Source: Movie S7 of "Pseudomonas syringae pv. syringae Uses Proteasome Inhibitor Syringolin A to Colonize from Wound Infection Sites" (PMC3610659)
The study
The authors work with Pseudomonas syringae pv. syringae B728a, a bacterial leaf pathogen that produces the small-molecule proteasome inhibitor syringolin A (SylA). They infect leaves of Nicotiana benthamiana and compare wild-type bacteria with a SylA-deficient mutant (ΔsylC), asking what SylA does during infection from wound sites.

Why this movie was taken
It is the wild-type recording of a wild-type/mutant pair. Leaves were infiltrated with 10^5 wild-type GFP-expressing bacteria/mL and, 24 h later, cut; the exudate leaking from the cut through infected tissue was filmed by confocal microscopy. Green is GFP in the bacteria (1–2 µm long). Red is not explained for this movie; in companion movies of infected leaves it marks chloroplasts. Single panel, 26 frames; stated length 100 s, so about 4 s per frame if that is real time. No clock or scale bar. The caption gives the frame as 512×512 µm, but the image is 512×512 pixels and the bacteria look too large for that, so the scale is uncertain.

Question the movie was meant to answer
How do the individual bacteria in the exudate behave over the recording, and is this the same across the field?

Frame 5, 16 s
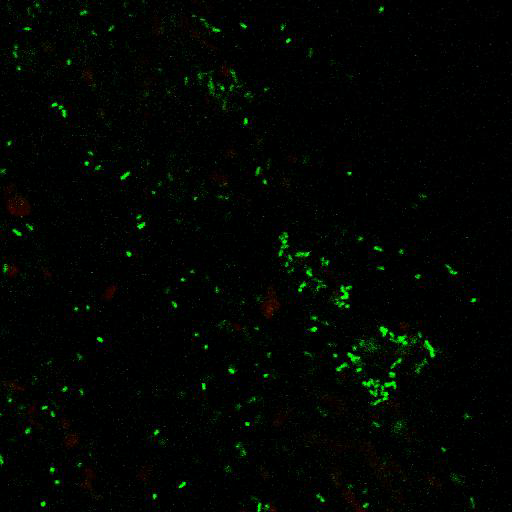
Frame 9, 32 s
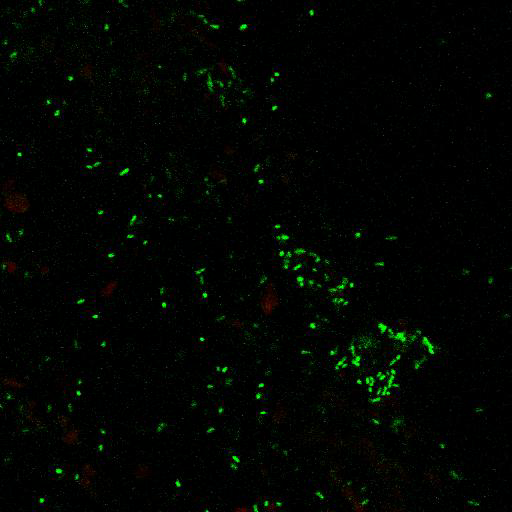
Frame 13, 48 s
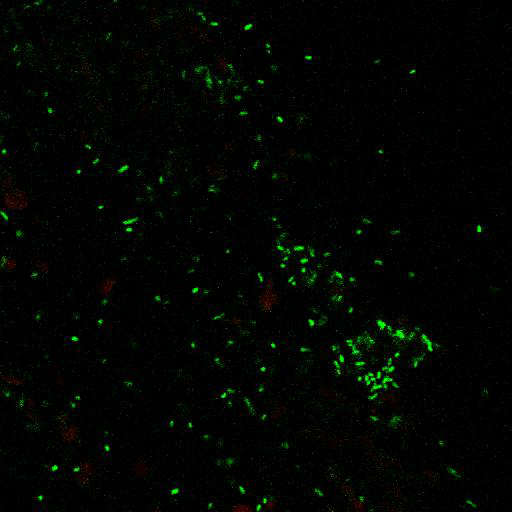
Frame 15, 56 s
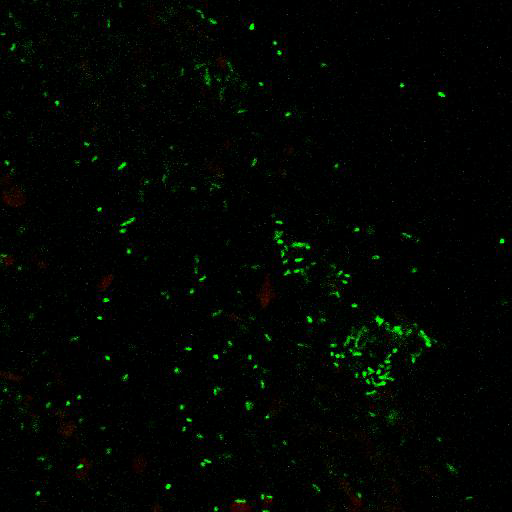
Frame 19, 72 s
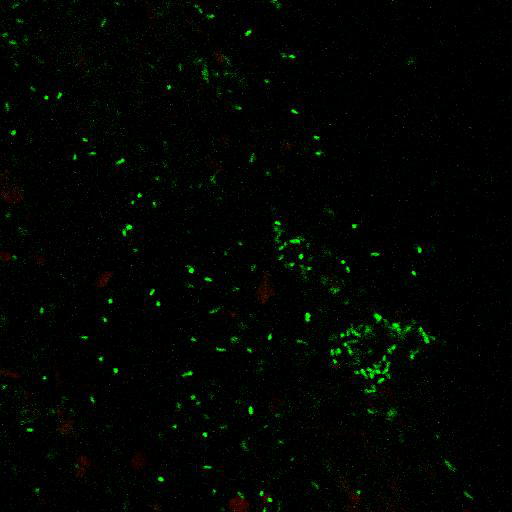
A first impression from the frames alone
Two isolated cells in the outer fluid keep a fixed geometry with the ring, as if on an unseen shared support. Frames: by eye, from about 12 s to the end the horizontal rod keeps its angle, and both cells keep almost the same offset from each other and from the bright upper corner of the ring, although the sample drifts and jumps near 56 s and other cells move past them. The rod does not seem to occupy this position in the first two or three frames, so it may have been caught early. Inference: an unlabelled wall fragment, glass surface or polymer matrix extends beyond the visible clusters and captures cells there.

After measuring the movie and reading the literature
Two stuck bacteria drift with the leaf sample
Among swimming bacteria leaking from a cut infected leaf, two lone cells stay at fixed places throughout and move only because the whole sample drifts; they are stuck to something the movie cannot identify, like about a dozen other lone spots in the same view.

What cannot be tested comes first: this movie has no transmitted light, depth stack or matrix stain, so what holds the two cells is unknown.

In fluid leaking from a cut, infected leaf, many wild-type Pseudomonas syringae cells outside the clusters move away between frames. The first reader noticed two that do not: a horizontal rod and a compact cell above the ring. Tracking confirms this for both, in 26 of 26 frames. Relative to a knob of the ring they wander by 0.5-0.8 px, close to localisation error, while the sample slides about 20 px up and 8 px left. Slight rocking is not excluded. Of 13 outer sites in one frame, only these two and one beside a cluster stay occupied; the other ten empty.

The suggested early capture is wrong: the rod's site is already occupied, dimly, in frames 1-3. Both cells brighten while the knob fades, so a focus change is the simplest explanation. The compact cell's identity in frames 1-3 is less certain.

The fixed geometry means less than it seems. Thirteen other static objects share nearly the same displacement, as do red bodies in two of three regions; the third, and one cluster, registered less, probably by registration failure. Thirteen of about 100 isolated spots persist. Constant distance to the ring shows that the cells are stuck in a drifting sample, not that they share a support with it. Glass-bound cells would behave the same. Brightness trends differ among static cells, hinting at several depths, but the pair brightens together and could lie on glass.

Persistent lone spots recur in wild-type leaf movies S3 and, less cleanly, S5, and are absent from the hanging drop S1 (0 of 21-38), which also differs in medium and geometry. Mutant movies S6 and S8 are uninformative for lone cells.

The paper reports 57 ± 4% motile bacteria in wild-type exudate. Its Fig 9C, a crop matching frame 3, shows the rod without a motility star. Against a simple reading, the compact cell and three other static spots, 4 of 6 in that crop, seem to carry stars; that assignment is by eye. The authors propose a glue-like matrix only for the mutant. P. syringae is known to attach to glass and plastic under plant-exuded signals, and B728a responds to contact with surfaces.

Conclusion: a real but ordinary observation of two anchored cells.

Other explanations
1) Unseen wall, debris or matrix (reader's reading). For: 13 isolated static spots; two static spots about 31 px apart have opposite brightness trends (+1.25 and -1.86 log2 units), and a plane explains 12% of trend variance over 17 objects, hinting at different depths. Against: nothing visible joins the cells; the capture claim fails; the decisive stain and transmitted-light tests cannot be run. About 40% for some plant or matrix surface; about 10% for one continuous support shared with the ring.
2) Coverslip adhesion. For: glass-bound cells in a drifting sample keep the same offsets; the pair brightens alike. Against: other static cells fade meanwhile; hanging drop has 0 persistent spots (different medium and geometry). About 40%, not excluded; z-position cannot be tested.
3) Free cells or replacement by other cells: rejected, under 3% for the rod and for the compact cell from frame 4; higher, about 10%, for the compact cell in frames 1-3.
4) Early capture of the rod: about 3%; already at its site in 3 of 3 early frames.
5) Image artefact: rejected; spots are cell-shaped, move with the sample, and no frame repeats (frame differences 3.6-4.1).

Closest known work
Nearest: PMC3610659 (source, opened): same cells and movie; the rod is shown unstarred and a non-motile fraction is implied. Left as new: only the tracked fixed sites of two lone cells over 100 s, and a mismatch with some stars.
PMC10062345 (opened, passages): P. syringae DC3000 attaches to polystyrene and glass in response to plant-exuded metabolites. Same: attachment in plant-derived fluid. Differs: strain, bulk assays, no cell tracking in exudate.
PMC7877591 (opened, passages): strain B728a changes gene expression when immobilised on glass, plastic or leaves. Differs: cells were placed on surfaces; no exudate imaging.
PMC7550585 and PMC4919084 (abstract openings only, not opened): syringae matrix polysaccharides; DNA-containing root traps immobilising Ralstonia.

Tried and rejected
Rod arriving after frame 3 (its site is occupied in frames 1-3). Special rigid link to the ring (static objects across the field share the drift). One plane for all static objects from brightness trends (R2 0.12: neither proves nor excludes glass for this pair). Registration on the upper-left cluster and lower-left red region gave about 12 px of drift instead of 20; taken as registration failure because singly tracked cells at upper left and lower left follow the common drift. Tracks on r5, r14, grp and ringR were poor (SD up to 2.3 px) and left out of the fit.

